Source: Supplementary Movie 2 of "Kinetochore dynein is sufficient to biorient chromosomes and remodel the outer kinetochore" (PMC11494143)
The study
The authors use the one-cell C. elegans embryo to ask what individual microtubule-directed activities on mitotic chromosomes contribute. The three major ones are the Ndc80 module and the kinetochore dynein module, both at the kinetochore, and the chromokinesin KLP-19 on chromatin. They compare embryos in which all three are removed with embryos in which only one is present. C. elegans chromosomes are holocentric, with line-shaped kinetochores.

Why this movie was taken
It shows the condition with all three removed, called the "blank slate", made by RNAi against knl-1 (needed for outer kinetochore assembly) and klp-19 together. The embryo expresses GFP::H2b, marking chromosomes, and GFP::γ-tubulin, marking spindle poles; both appear in the same greyscale channel. Single panel. Each frame is a maximum intensity projection of 5 planes 1.5 µm apart, from a spinning-disk confocal; the methods give one stack every 3 s for this type of imaging. Playback is 18 times real time. No clock or scale bar is visible in the frames supplied.

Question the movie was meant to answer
How are the chromosomes positioned and angled relative to the two spindle poles over time when these activities are absent?

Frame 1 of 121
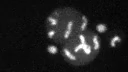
This is a one-cell C. elegans embryo about to build its first mitotic spindle. GFP::γ-tubulin marks the two centrosomes, which nucleate microtubules, and GFP::H2b marks the chromosomes. Normally, kinetochore dynein helps chromosomes capture and orient on microtubules, Ndc80 couples them to microtubule ends, and KLP-19 on chromatin is thought to push them away from the poles. Together these gather the chromosomes into a plate, each holocentric rod lying across the spindle axis so that its sister kinetochores face opposite poles. Here knl-1 and klp-19 RNAi should remove all three activities, so the movie asks where chromosomes go, and at what angle, when microtubules can act on them only by other means.

The embryo is in late prophase, before the nuclear envelopes break down. The two pronuclei are pressed together and still hold a haze of unincorporated histone, so their envelopes still act as barriers. Their chromosomes have condensed into separate rods, scattered at varied angles, with several overlapping in projection. The centrosomes have already separated to opposite ends of the pronuclear junction, defining the future spindle axis. One curved piece of chromatin lies outside both pronuclei, beyond one centrosome; it may be a polar body or a chromosome left out after faulty meiosis, which this frame cannot settle.

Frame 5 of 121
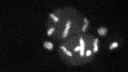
The pronuclei and their centrosomes are turning together, bringing the future spindle axis toward a new orientation. One centrosome swings one way while the other swings back, so the line joining them tilts by roughly ten degrees and lengthens only slightly. In wild-type embryos, dynein at the cell cortex, pulling on astral microtubules, drives this rotation. It needs no kinetochores, which probably explains why it still occurs here.

Most chromosomes are carried along in the same direction, so much of their shift is not microtubules acting on them directly. A few also tumble, and the overlapping cluster partly separates, showing they are still free to turn. The histone haze dims slightly but stays confined, which could be the first leakiness before envelope breakdown.

The outside chromatin moves in the same direction and now looks shorter, probably from tilting. That leans toward cytoplasmic chromatin near the aster rather than a polar body fixed at the surface, without proving it.

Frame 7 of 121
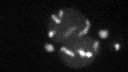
The rotation of the centrosome–pronuclear complex has paused, and the whole assembly now drifts sideways instead. Both centrosomes move by a similar amount in the same direction, so their spacing and the tilt of the line between them barely change. Such drift probably reflects shifting net force on the two asters, which does not need kinetochores.

The chromosomes are harder to read. Mostly in the last step, a long rod fades, the upright rod in the overlapping cluster drops out, and another appears at the pronuclear edge. Simultaneous change in both pronuclei, while the centrosomes keep their brightness, suggests that the pronuclei rolled about the centrosome axis or that the focal planes shifted, bringing different chromosomes into the shallow stack. It is not evidence of chromosomes being pulled to a pole.

Histone haze still fills both pronuclei with a clear boundary, so the envelopes remain effective barriers and the slight dimming seen earlier has not become obvious leakage. The outside chromatin looks more compact, possibly end-on, and its identity is still open.

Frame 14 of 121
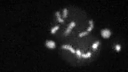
The embryo is still in late prophase, but nuclear envelope breakdown is probably beginning. The histone haze thins gradually in both pronuclei and their outlines soften, while the centrosomes stay bright, so a focus shift or bleaching alone is unlikely. A faint boundary remains, so the barrier has weakened at most, and γ-tubulin and histone would not show where it leaks first.

The long rod returns within a step or two at nearly its old place but lying some 30 degrees flatter to the spindle axis, then swings about halfway back. That fits one chromosome tilting with a pronucleus that rolled, better than a simple loss of focus. The curved chromatin now shows a gap, so it is probably two chromosomes. That would give the upper pronucleus about six, the haploid number.

The centrosomes turn only a few degrees, with almost unchanged spacing. Chromosomes tilt locally: the paired rods spread apart, and one bright mass in the lower pronucleus becomes compact, perhaps end-on, then lengthens. None moves steadily toward a centrosome, so the chain in the lower pronucleus is probably chance neighbours seen in projection, not a forming plate.

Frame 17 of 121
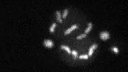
The centrosome–pronuclear complex has resumed a slow rotation. One centrosome rises slightly and the other sinks, tilting the axis by about three more degrees with little change in spacing, while the whole assembly drifts sideways. The outside chromatin moves with its neighbouring centrosome, further favouring cytoplasmic chromatin carried with the aster.

The chromosomes turn more than the axis does, and not together. The long rod swings roughly 15 degrees toward the spindle axis, whereas the short rod near one centrosome turns the other way, more upright, mostly in the last step. A compact mass in the lower pronucleus lengthens into a rod, probably by tilting into the imaging plane. This lack of a shared direction suggests local jostling rather than organised alignment, and no chromosome moves steadily toward a pole.

The gap in the curved chromatin persists, strengthening the case for two chromosomes and six in the upper pronucleus. Its histone haze fades further, consistent with envelope permeabilisation, but chromosomes remain in two separate groups.

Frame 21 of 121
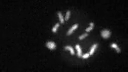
The embryo appears to be losing the nuclear barrier gradually while its chromosomes keep reorienting without order. The histone haze thins further, most clearly between the lower chromosomes, yet the chromosomes stay bright. This fits soluble histone escaping through a permeabilising envelope, though the two groups remain apart.

The centrosomes now turn back by about four degrees, undoing the last small rotation, at nearly constant spacing. The axis is therefore wavering, probably as the pulls on the two asters shift, rather than turning steadily one way. In the lower pronucleus, a compact mass lengthens into an upright rod, while its neighbour shortens, so one is probably tilting into the imaging plane and the other out of it. The long rod swings back the same way as the axis but about twice as far, and the short rod near one centrosome leans over again. These reversals support jostling; one rod lying across the axis is not a plate.

The gap in the curved chromatin widens, strengthening the two-chromosome reading. The outside chromatin extends into a rod, confirming that its compact look was tilt and favouring a condensed chromosome, though a polar body is not excluded.

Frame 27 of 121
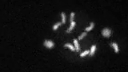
The embryo seems to be passing through envelope breakdown, with its poles beginning to move apart. Rotation has stopped, and the centrosomes separate gradually by about 5% along an almost unchanged axis, mostly by the one on the side away from the outside chromatin moving outward. Cortical dynein pulling on asters is a likely cause. Little chromosome-based coupling should resist it here, though so small a change cannot show that.

The histone haze is now barely above cytoplasm, so permeabilisation has advanced. The two chromosome groups draw closer, chiefly in the last few steps, when an upright lower rod swings toward the upper set. The barrier between them may be weakening, or microtubules may be pushing in, but mixing is not yet visible.

Several rods, including the long one, steepen relative to the spindle axis, but the small rod nearest the outward-moving centrosome flattens. Two lower rods shorten and then lengthen again, consistent with tumbling through depth. This is still not collective alignment, and no rod moves steadily toward a pole.

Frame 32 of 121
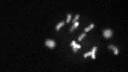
The chromosomes begin to draw in from both poles toward the middle of the forming spindle, while the spindle itself pauses. Centrosome spacing and tilt hardly change, so the earlier 5% lengthening has not continued, but rods nearest one centrosome move gradually away from it, by more than the whole assembly drifts. Those facing the other centrosome shift slightly inward or hold back. With KLP-19 depleted, growing microtubules entering the permeabilised pronuclei may push chromosomes by simple contact; remnants of a shrinking envelope could also herd them.

In the lower group, one rod slides across its upright neighbour to make a cross, and the other two meet in a Y. Both are probably overlaps in projection. The upper rods become more parallel, but oblique to the spindle axis rather than across it, so this is only weakly ordered. The two groups remain distinguishable.

The outside chromatin turns and lengthens while its neighbouring centrosome barely moves, so it can reorient independently, further favouring a free chromosome.

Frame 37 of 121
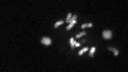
The spindle poles are moving apart again, with no sign of a chromosome plate. Spacing grows gradually by about 6%, almost entirely because the centrosome away from the outside chromatin moves outward; after a brief delay, the axis also turns about four degrees. Cortical pulling on that aster, weakly resisted by chromosomes, is a likely cause. Most chromosomes shift only about as far as the spindle midpoint, so the earlier inward herding has not clearly continued.

Three rods in the upper group swing toward the spindle axis by roughly 16–28 degrees, more than the axis turns; one jumps last and ends almost parallel to it. Perhaps, without kinetochore attachments, rods passively lie along microtubule bundles. The alignment is not general: two lower rods stay steep.

The Y comes apart, confirming an overlap. A faint mass appears among the lower chromosomes, probably a fifth entering the imaged depth. The outside chromatin could then be the missing sixth, though overlaps make this count provisional.

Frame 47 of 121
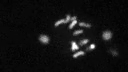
The embryo's spindle is still lengthening while more chromosomes come to lie along it than across it, the opposite of the normal arrangement. The poles separate by only about 3%, again through the centrosome away from the outside chromatin, and the axis turns two or three degrees. The middle rod flattens toward the axis. The lowest rod first steepens, then flattens and slides toward the spindle midzone, while the upper rod on the far side swings past the axis, tilting the other way. These rods, and one newly visible, lie within about 25 degrees of it, which fits passive alignment along microtubules without kinetochore attachment.

The order is partial: the long rod dips and reappears shorter and steeper, and another shrinks to a bright spot, probably end-on. Two lower chromosomes overlap again.

The faint mass sharpens into a rod, supporting a fifth lower chromosome. The outside chromatin fades, probably leaving the imaged depth. Some rods draw inward, but others stay off-centre, so no plate has formed.

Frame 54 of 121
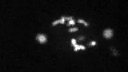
The spindle lengthens about twice as fast as before, and its chromosomes increasingly lie along its length without gathering into a plate. The poles separate by another 5–6%, mostly through the centrosome away from the outside chromatin, with no net rotation. This still fits astral pulling against little resistance from chromosomes.

The upper chromosomes now form a shallow arc over the spindle. The middle rod flattens to within five to ten degrees of the pole-to-pole axis, and the one nearest the far pole bends down toward it, as if following curved microtubules at the spindle's edge. The long rod shrinks to a compact mass, probably tilting toward end-on.

Below, the overlapping pair briefly resolves into an upright rod and a spot, confirming two chromosomes; the spot then lengthens into an oblique rod. The lowest rod moves quickly inward to meet it, making a three-chromosome cluster, probably overlapping rather than joined. Its neighbour fades in the last step, likely leaving the imaged depth. Clustering is local, and no rod travels steadily to a pole.

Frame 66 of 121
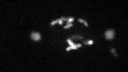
The spindle keeps lengthening at its faster pace while its chromosomes stay behind. The poles separate steadily by about 11%, mostly through the centrosome away from the outside chromatin, and the axis turns about three degrees. The upper arc barely widens, so the gap between chromosomes and each pole grows. In other one-cell embryos, poles that part before anaphase show that kinetochores are not holding load against cortical pulling [PMC5818066]; that probably applies here, because no sister separation is visible to indicate anaphase.

The middle rod, already lying to one side of the pole-to-pole axis, moves farther out in the last steps, meets the upper arc and tilts to about 25 degrees. What moves it is not shown. Nor is the spindle's core simply cleared: the dim lower chromosome reappears there as an axis-parallel rod before fading, which supports the depth explanation, though it may lie above or below the core.

Alignment remains partial. The compact upper mass opens into an oblique rod, confirming tilt, and the rod nearest the far pole steepens. The lower three change from an L to a crossing, then a branched shape, fitting overlap, with the upright rod leaning over.

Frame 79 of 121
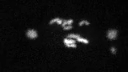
The chromosomes have become more parallel to the spindle's length, and both groups begin to close on its axis, as the poles keep separating without drawing them apart. The poles part steadily by about 9%, now with both moving outward, and the axis turns about two degrees. No sister separation is visible, so this still looks like astral pulling against weak chromosome coupling rather than anaphase.

The distance between the upper and lower groups shrinks by about a quarter. Microtubule bundles narrowing as the spindle stretches could carry them inward, though none is labelled.

The clearest turning is in the lower group. The leaning upright rod swings down early, turning the branched cluster into nearly parallel rods. The bright spot nearest the far pole lengthens into a rod along the axis, probably by tilting into view, and ends farther from that pole. Both fit passive alignment along microtubules rather than poleward pulling. Order remains partial: one upper rod stays oblique, and the rod nearest the far pole kinks late. The dim lower chromosome brightens just beside the axis, probably entering the imaged depth.

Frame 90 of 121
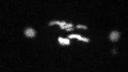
The spindle keeps stretching and its chromosomes now form strands along its length, still without a plate. The poles part steadily by about 5–6%, both moving outward. The axis also tips about four degrees within some 12 s and returns about halfway, a first small see-saw that may be the start of cortical rocking. Both chromosome groups keep closing on the pole-to-pole axis, so microtubule bundles are probably narrowing as they lengthen, carrying the chromosomes inward. The formerly oblique upper rods merge into a nearly continuous chain, and the kinked rod straightens along the axis in the last step. Two lower rods now run end to end, appearing as one curved strand.

The other lower rods close into one bright block, probably overlapping in projection. It slides slowly toward the pole away from the outside chromatin while the curved strand holds near its place. Sliding microtubules or weak residual coupling could cause this. At 3 s per frame, about three minutes have passed since inferred envelope breakdown, whereas wild-type anaphase begins about 160 s after the envelope becomes permeable [PMC8956289]. Anaphase may therefore have begun, but no sister separation is resolved.

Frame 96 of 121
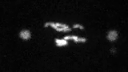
The spindle lengthens more slowly, by about 3%, and shifts along its own axis with its chromosomes in tow. One pole advances while the pole beside the outside chromatin follows, so net pulling probably favours the leading aster, although drift of the embryo could contribute. The axis tips slightly, then swings back two to three degrees, mainly in the last two steps. Coming after the first small see-saw, this makes early cortically driven rocking more likely, though the tilts are still small.

Both chromosome groups move about as far as the spindle midpoint, and their distances from the axis barely change. The narrowing has therefore paused, and the bright block no longer slides poleward, which weakens evidence for sustained residual pulling.

In the upper chain, two strands gradually part around a lengthwise gap. These may be neighbouring chromosomes or loosening sisters, but they part across the spindle rather than toward opposite poles, so this is not anaphase segregation. The curved lower strand becomes stepped, supporting two rods placed end to end. Chromosomes remain lengthwise, without a plate.

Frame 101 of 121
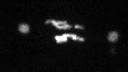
The spindle is now swinging sideways at one end while it still slowly lengthens. The pole away from the outside chromatin moves steadily across the axis while the other barely shifts, tilting the axis by four to five degrees with only 2–3% added spacing. An imbalance in cortical pulling around that aster is the likely cause. In wild-type anaphase the posterior pole rocks more than the anterior, so this larger swing after the earlier small tilts resembles rocking that is building up.

The chromosomes broadly turn with the spindle, so something, probably surrounding microtubule bundles, holds them within it without outer kinetochores. The upper chain also settles slightly nearer the axis.

In that chain, the lengthwise gap opens at one end into a fork, with the two arms still side by side. Neighbouring rods or unzipping sisters could do this; neither arm goes poleward. The lower block and strand now appear continuous, probably by overlap. No plate or segregation is visible.

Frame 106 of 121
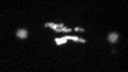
The spindle is rocking at the same end, and this time the large swing reverses. The pole away from the outside chromatin hesitates for one step, then moves toward the lower chromosomes' side and outward, while the other pole barely shifts. The axis turns back about three degrees and spacing grows by about 2%. That fits alternating cortical pulls on one aster, as in wild-type anaphase rocking, and after the earlier small tilts an oscillation is likely, though still irregular.

The chromosomes mainly follow the spindle midpoint and turn less than the axis, as if held loosely in the central microtubules rather than tied to the swinging pole. Within the upper fork, one arm's tip retreats steadily toward that pole while the other arm stays put. The rod may be sliding lengthwise along microtubules, or shortening by tilt. The upper chain ends more beaded, perhaps loosening sisters or early decondensation. The lower strand's step smooths and its tip reaches slightly farther toward the opposite pole. No sister sets segregate.

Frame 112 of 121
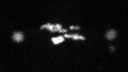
The spindle is still rocking and slowly lengthening, and both ends now swing. The pole beside the reappearing outside chromatin moves across the axis early, then holds. The other keeps moving gradually the opposite way, so the axis turns almost four degrees and spacing grows by about 2%. Continuation of the second swing strengthens the case for cortical rocking, with pulling now probably unbalanced at both asters.

The bright lower block stays with the spindle midpoint, but the lower strand lags and shifts sideways almost onto the pole-to-pole axis. A narrow gap opens between them, supporting the earlier overlap reading. Because it separates neighbouring rods, it is not segregation; saturation could hide sisters inside the block.

In the upper chain, the fork closes around a small dark centre and one arm breaks into a short rod. Chromosomes bending or overlapping could do this, as could loosening sisters. The outside chromatin brightens beside its original aster, probably re-entering the imaged depth, supporting its association with that aster.

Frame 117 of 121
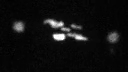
The spindle makes a second large swing back, and a fast one, so true rocking is now the best reading. After the previous swing ends, the pole away from the outside chromatin reverses and crosses the axis with growing speed; a step or two later the other pole moves the opposite way. The axis turns about eight degrees in roughly 12 s while spacing grows by only 2%. This resembles wild-type anaphase rocking, driven by alternating cortical pulls, and needs no kinetochores.

The block, lower strand and upper chain all turn the same way and remain lengthwise, so microtubule bundles probably carry them. They lag the sideways shift of the pole-to-pole line: the upper chain lies closer to it, the lower chromosomes farther away. The lower strand also keeps lagging lengthwise, its tip now farther from the spindle midpoint, so the lower chromosomes are spreading along the spindle.

The upper chain's dark centre fills in, and a short piece separates from it at the end, probably a neighbouring rod. No sister sets reach the poles, and there is no plate.

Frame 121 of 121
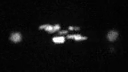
The spindle swings back again, a third large reversal that makes alternating cortical pulls the likely explanation. The last swing coasts one more step; then the pole away from the outside chromatin crosses toward the lower chromosomes' side, turning the axis about eight degrees in roughly 9 s. The other pole moves less and a step later, fitting the larger rocking of one pole in wild-type anaphase. Spacing grows by only about 2%.

The chromosomes turn the same way but again lag: now the lower ones end nearer the axis and the upper chain farther away, reversing the last displacement and supporting a loose hold by microtubule bundles. The upper chain also slides lengthwise toward the swinging pole while the block barely does, so the groups are probably not rigidly linked.

The movie ends with chromosomes strung mostly along the spindle, without a plate or resolved sister segregation. That is the opposite of normal orientation and fits passive alignment by surrounding microtubules, though those are unlabelled here.

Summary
The embryo builds a bipolar spindle, but its chromosomes lie along it and form no plate. In late prophase (0 s), chromosomes are separate rods in two pronuclei at mixed angles. As the centrosome–pronuclear complex turns and wavers, histone haze fades steadily from the first frames, is about halved by 50–60 s and levels off near 80 s, marking probable envelope breakdown. Chromosomes then shift inward, perhaps pushed by microtubules, and by about 135–160 s many lie along the spindle.

The poles separate about 1.8-fold over the movie, probably pulled by cortical dynein through astral microtubules against little resistance from chromosomes. The pace roughly doubles at about 140 s. From about 160 s (frame 54) to 360 s, pole spacing grows about 45%, while the chromosomes' lengthwise spread ends only about 10% larger: it first shrinks slightly, then grows by about a quarter in the last minute as the lower strand lags behind the moving spindle midpoint. The two groups close on the axis from about 200 s and form lengthwise strands by about 270 s. The spindle axis see-saws by two to four degrees from about 245 s, and by up to seven to nine degrees after 300 s, with chromosomes following loosely. No separation of sister sets toward opposite poles is resolved by 360 s. Microtubules are unlabelled, so every force named here is inferred.

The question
Without these activities, chromosomes stay between the poles, loosely around the spindle's middle, but spread lengthwise and offset to either side of the axis. None reaches a pole. Their angles begin scattered (frames 1–21), are partly ordered by frame 54, and become mostly parallel to the axis by frames 90–121, opposite to the normal arrangement across it.

The movie answers clearly for the overall outcome and partly for individual chromosomes, because tilt, overlap and the shallow stack hide some angles. Passive alignment by microtubule bundles is the likely cause, but it is not shown. The paper's control movie forms a tight plate, holds its poles at about 1.3 times their starting spacing, and then separates its sisters. Its knl-1-only movie, with KLP-19 left in place, packs chromosomes into two compact masses near mid-spindle, yet its poles also part about 1.8-fold. That suggests KLP-19 confines chromosomes lengthwise and outer kinetochores restrain the poles, but with one embryo per condition this is only suggestive, and none of the movies confirms depletion.

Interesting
1. The chromosome groups from the two pronuclei remain largely on opposite sides of the spindle (frames 21, 54, 96, 121), as they do in the knl-1-only movie but not the control. Membrane remnants between the pronuclei may keep them apart: their scission normally accompanies chromosome alignment and fails in embryos without kinetochores [PMC8956289]. I am moderately sure of the separation, less of its cause. Labelling maternal and paternal histone differently, with a nuclear membrane marker, would test it.

2. Chromatin outside the pronuclei stays near one aster. With about six chromosomes in one pronucleus and five in the other, it could be one lost in meiosis, plausible because KNL-1 depletion makes most oocytes aneuploid [PMC10329006]. The other pole moves out and rocks more, as a posterior pole would, which would place this chromatin at the anterior, where oocyte meiosis occurs. A polar body remains possible; confidence is low. Filming from meiosis, with full-depth stacks and a membrane marker, would decide.

3. Rocking resembles anaphase although sisters are not seen separating. The cell cycle may have advanced without segregation, or sisters may have loosened unresolved. I am fairly sure of rocking, unsure of cohesion. Imaging securin loss and cohesin, and depleting GPR-1/2 to weaken cortical pulling, would test this.

